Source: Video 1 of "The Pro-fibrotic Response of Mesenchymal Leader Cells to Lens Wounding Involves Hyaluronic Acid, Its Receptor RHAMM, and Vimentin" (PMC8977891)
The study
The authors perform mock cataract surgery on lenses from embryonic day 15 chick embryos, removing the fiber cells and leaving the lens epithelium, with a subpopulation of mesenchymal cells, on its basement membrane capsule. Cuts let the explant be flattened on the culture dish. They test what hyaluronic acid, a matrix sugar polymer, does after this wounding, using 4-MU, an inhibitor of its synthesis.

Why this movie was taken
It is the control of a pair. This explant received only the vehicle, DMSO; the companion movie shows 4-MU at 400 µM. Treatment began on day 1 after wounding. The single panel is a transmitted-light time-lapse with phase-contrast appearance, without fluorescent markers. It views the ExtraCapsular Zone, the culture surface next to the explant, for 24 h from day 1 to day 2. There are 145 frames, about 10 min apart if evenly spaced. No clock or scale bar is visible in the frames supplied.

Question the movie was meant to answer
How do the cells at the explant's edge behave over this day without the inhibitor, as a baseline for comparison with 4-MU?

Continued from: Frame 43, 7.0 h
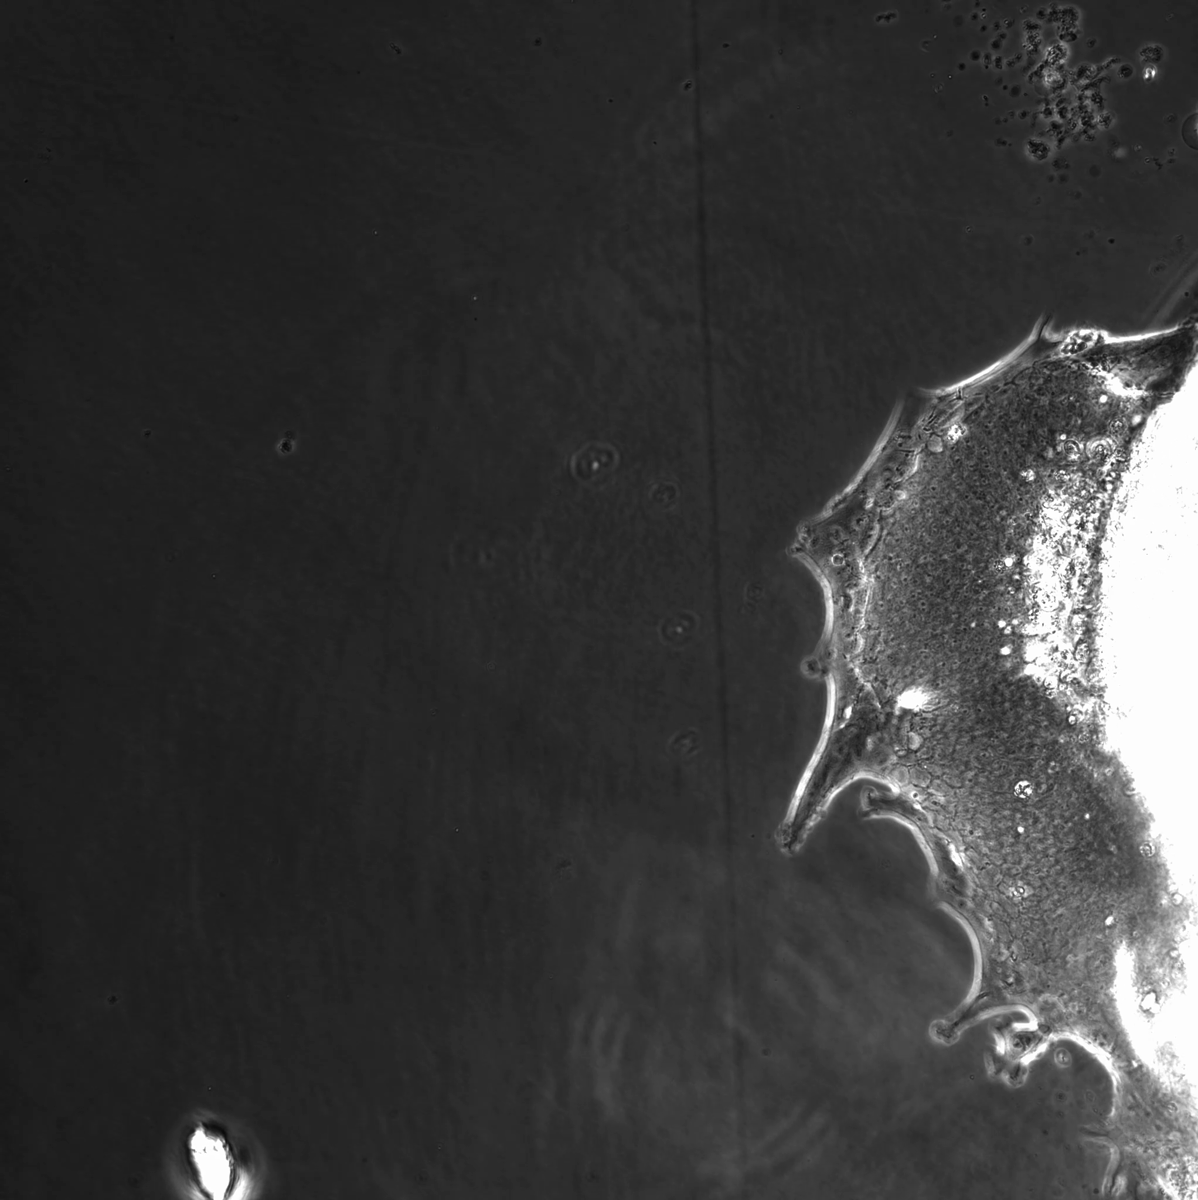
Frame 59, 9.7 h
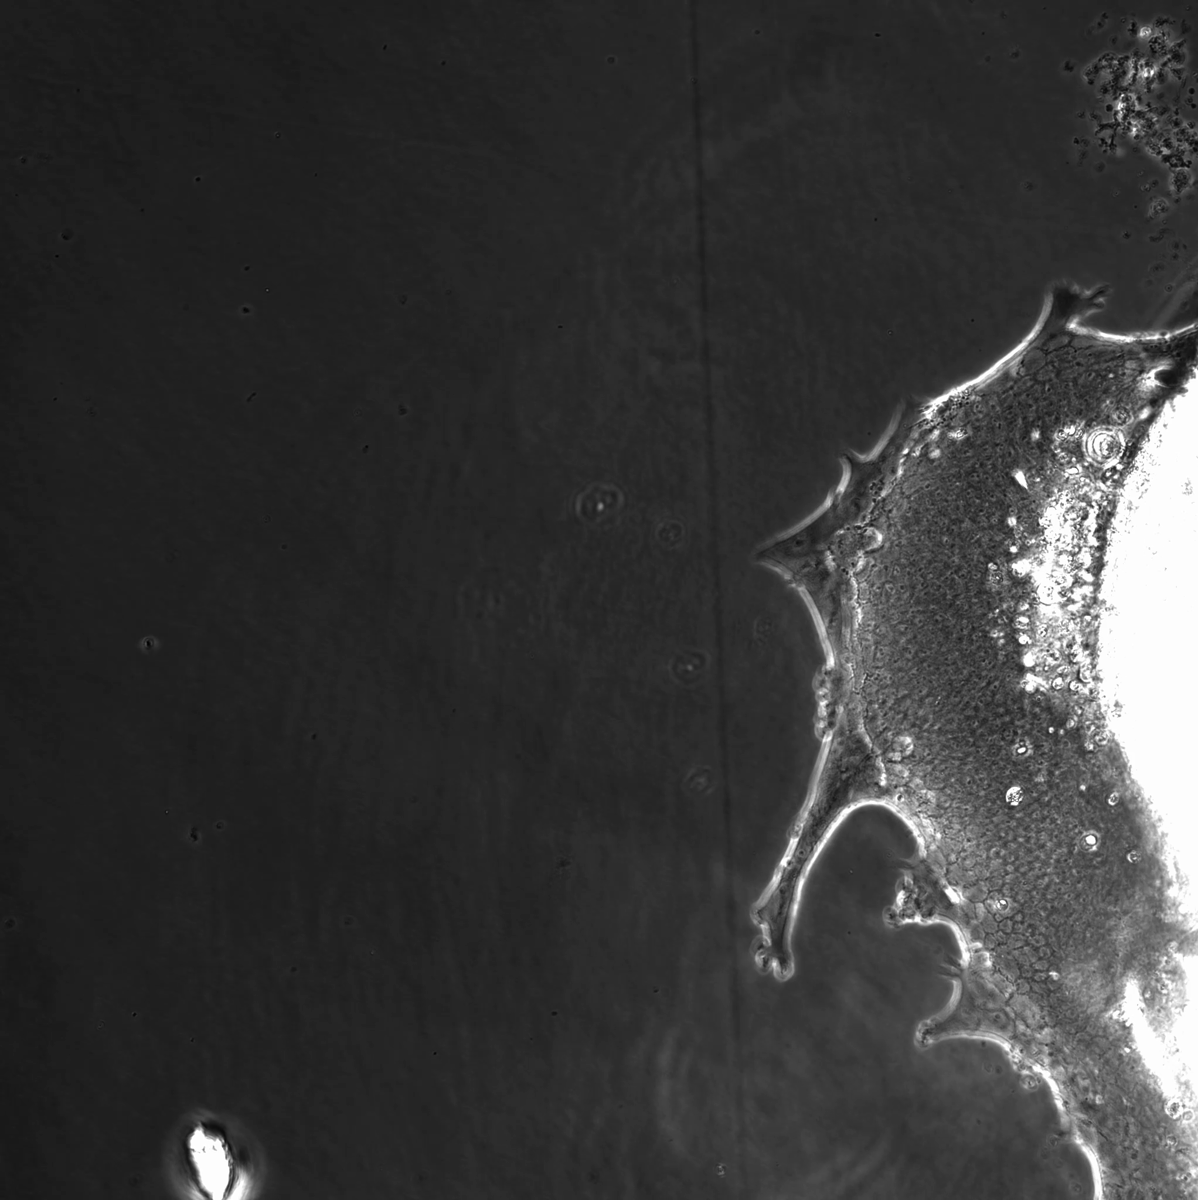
The leading cells now pull the sheet outward mainly through a few durable anchors, while weaker ones break and cells within the edge probably divide. The outer bulge's long projection elongates throughout, fastest after about 9 h, and has become a stout strand with several rounded bodies at its tip. That suggests cells are moving in behind the leader, so it outlasts a bare process. The bulge's upper corner sharpens into a cone from about 8.3 h, and the uppermost spur sprouts a ragged, branched tip after 9.2 h.

The lowest island rejoined firmly enough to draw the margin into a long stalk by 7.5-8.5 h, so load-bearing adhesion probably re-formed. By 8.7 h the stalk is gone and the rim is shallowly scalloped, consistent with rupture or release under tension. The old spike flattens by 7.5 h, and a new anchor emerges farther along from about 7.8 h, then broadens.

One rim cell rounds at 8.0-8.2 h and is replaced by two bodies at 8.3 h that soon flatten; another, on the bulge's margin, rounds at 9.0-9.3 h and becomes two adjoining bodies at 9.5 h. This round-then-pair sequence favours mitosis, although chromosomes are not resolved. A swelling at the strand's base flattens into granules without a clear pair. The followers keep a cobblestone pattern, suggesting retained epithelial junctions.

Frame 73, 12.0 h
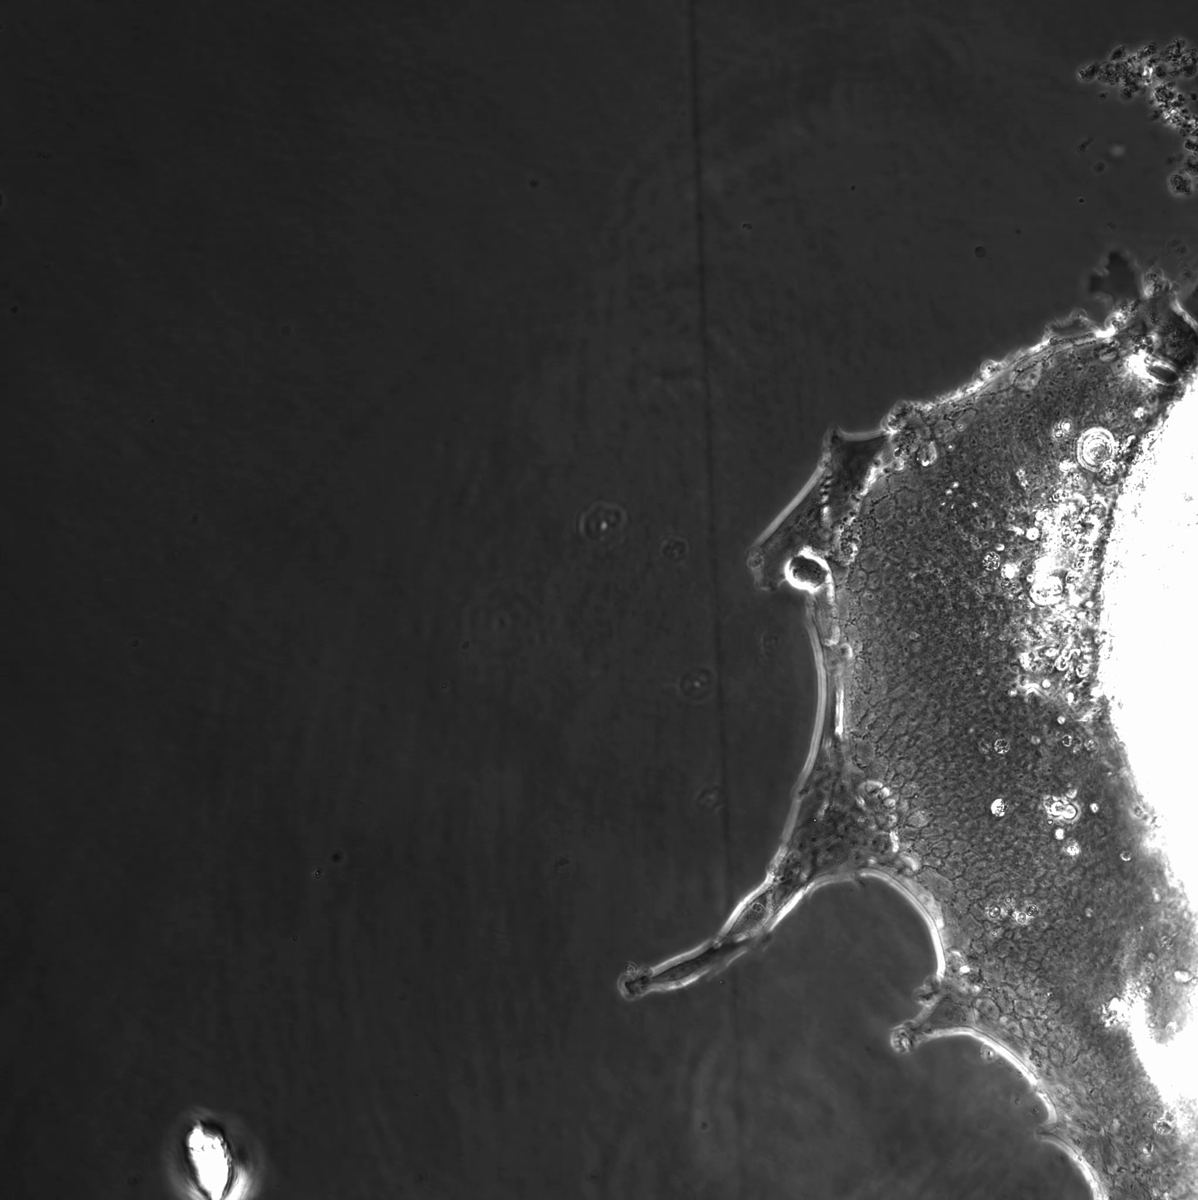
The edge cells are concentrating their outward pull on one dominant strand as weaker anchors fail. The uppermost cone releases by 10.0 h and its margin springs back, suggesting failed adhesion under load; a ragged process regrows closer to the explant from about 10.8 h. The anchor below the long strand folds back and is absorbed by 10.5 h, merging two bays into one arc.

The long strand's tip splays by about 10.5 h, then its outer branch extends while the inner one is drawn in. The strand swings away from the explant and lengthens, slowing around 11.2-11.7 h. Its base widens into a granular triangular web, probably as followers are recruited or pulled forward.

On the upper corner, two cells or cell groups become rounded and refractile by 11.2 h; only one remains obvious at 12.0 h. Mitosis or contraction after partial detachment could explain this, but no division is resolved. The followers' cobblestone pattern persists, so individual leaders are not yet scattering from the sheet.

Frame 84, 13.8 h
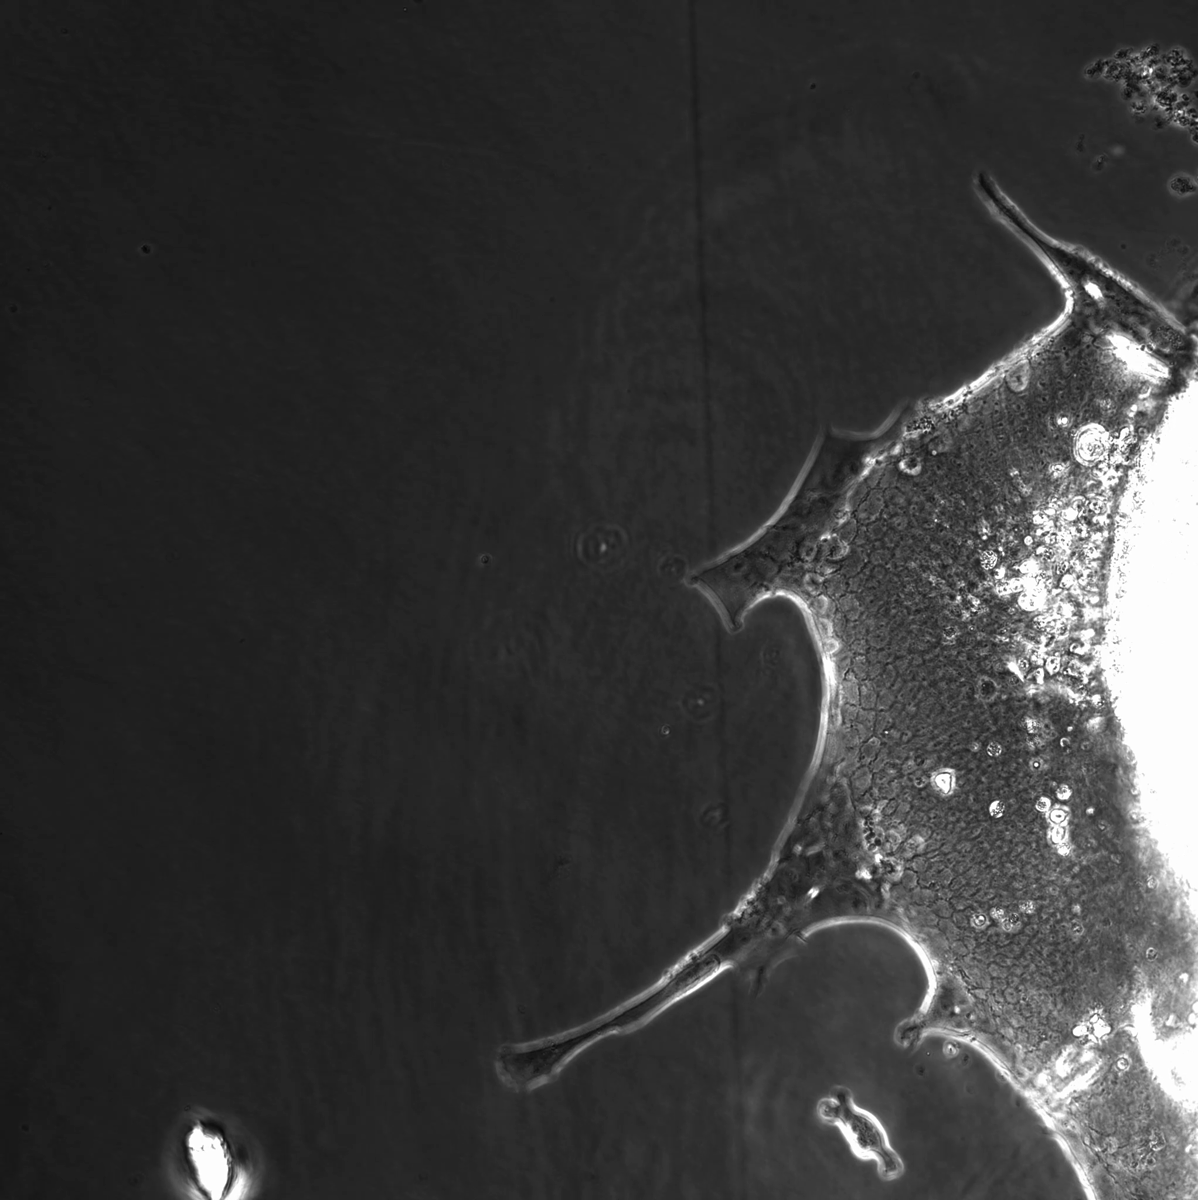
The edge cells now pull outward from three main projections. The long strand's tip keeps moving away from the explant, while the web at its base fills part of the bay below, so followers are probably still feeding in. On the upper corner, the remaining rounded cell is replaced by two adjoining bodies at 12.2 h, which turn lobed and granular by 12.3 h and then spread, so mitosis is the likely reading. The corner then sharpens, and a second point appears by 13.2-13.5 h with a taut arc between. The uppermost ragged process expands from 12.7 h, then narrows and lengthens sharply by 13.5 h, so its adhesions are probably holding this time.

A cell in the margin rounds at 12.3-13.2 h and is flat by 13.5 h, compatible with mitosis. Cells at the strand's base round by 13.0 h, then become lobed and granular; blebbing death or division could explain this.

A cell process enters from outside the view from 12.2 h and by 12.7 h trails a taut strand behind it. At 12.8 h it is a detached, rounded cell or small cluster that later elongates with two knobbed ends. Such abrupt rounding suggests that a stretched link broke, but its origin is unseen, so scattering from the sheet remains possible. The cobblestone followers remain cohesive.

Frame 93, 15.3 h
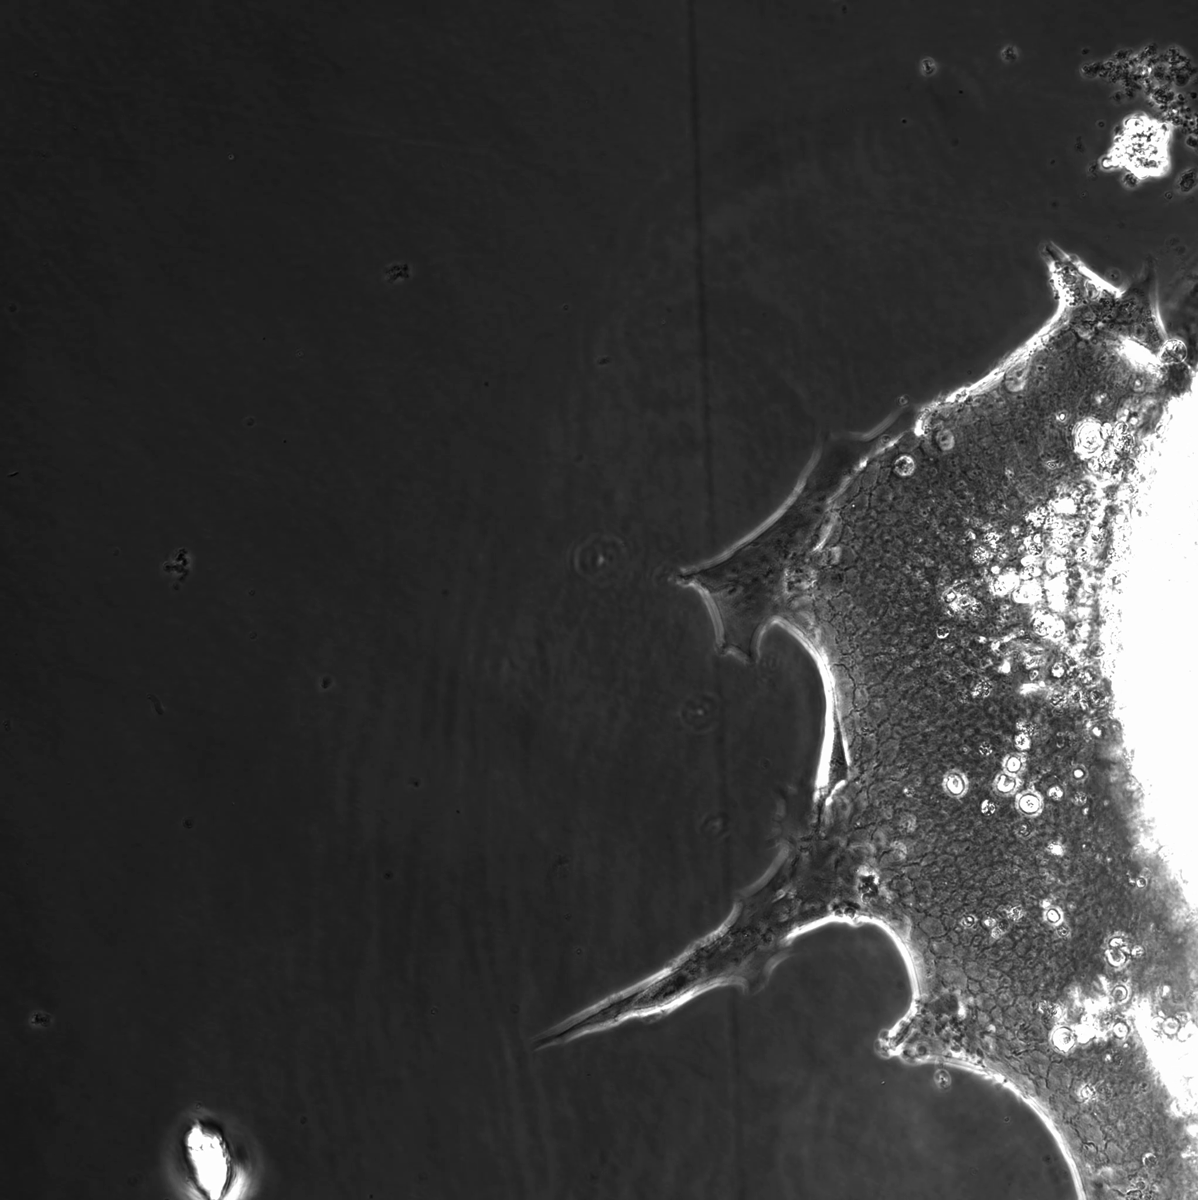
The edge cells keep pulling, but the tips are losing their grip while the cells behind them spread. The uppermost process begins shortening after 14.0 h and by 14.7 h has collapsed into a refractile stub; small points sprout from that region by 15.3 h. I was wrong to expect its adhesions to hold. The long strand's splayed tip also narrows to a tapered point and retracts steadily after 14.0 h, giving back over a third of what it gained in the previous two hours, while its granular base widens, so followers are probably still moving in.

Taut rims separate from the sheet on both sides of the strand. A slit opens behind the lower bay's rim at 14.8-15.0 h and reseals by 15.3 h; another then opens between the bright rim of the large bay and the sheet. Each rim is probably a contractile strand pulling away from weaker junctions. The outer bulge's second point broadens, and a wedge of cells fills in behind the lower anchor as its tip creeps outward.

The isolated elongated cell or cluster leaves the view by 14.7 h. A rounded cluster crosses the field from 14.0 h without visible processes, more like drifting than crawling, so neither shows cells scattering from this edge.

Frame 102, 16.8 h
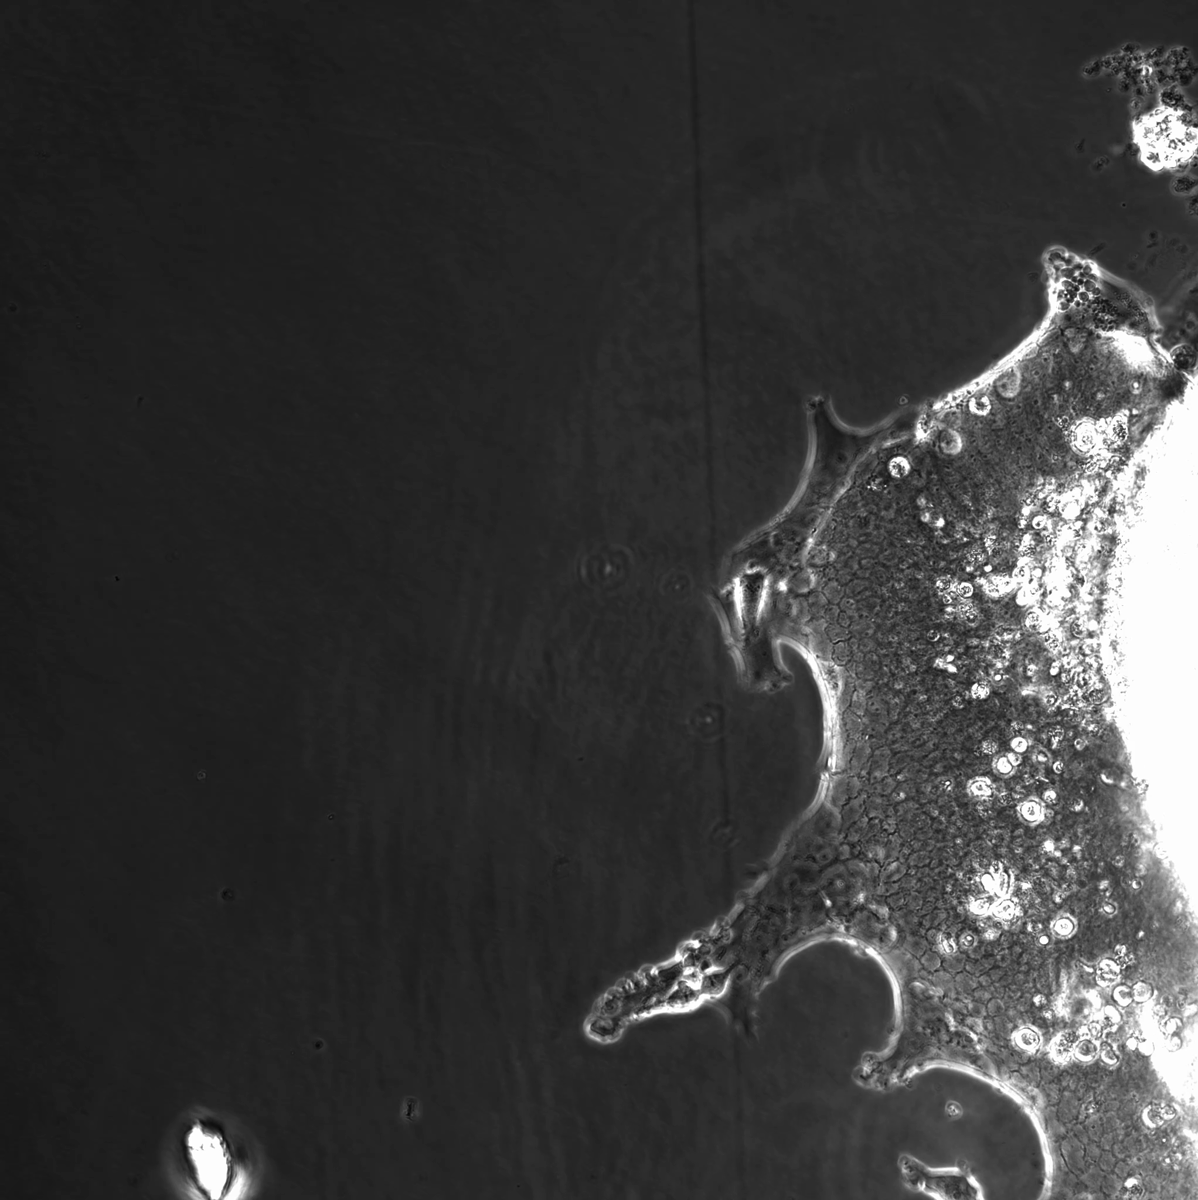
Leading cells are losing their outermost grip while cells in the long strand probably divide. One strand cell rounds up by 15.5 h and is replaced by two adjoining bodies at 15.8 h, which stay refractile and lobed until after 16.3 h; a second rounds closer to the base at 16.2-16.3 h and is lobed by 16.5 h. The first repeats the round-then-pair sequence that favours mitosis, though chromosomes are not resolved. The strand's tip, which had been shortening slowly, jumps back at 16.0 h, just after the pair appears, and becomes blunt. Rounding weakens adhesion, so division may help explain this, while a new short spike anchors the strand's base.

The outer bulge's sharp corner also retracts by 16.3 h, and a fresh point above it stands out by 16.5-16.7 h, so the load shifts between anchors. The bulge then shows bright streaks, either taut cells or gaps opening between them.

The slit behind the large bay's rim closes by 15.8 h, so it was not lasting tearing. A rounded cell or cluster enters the lower bay at 16.2 h and extends processes by 16.8 h; its origin is unseen.

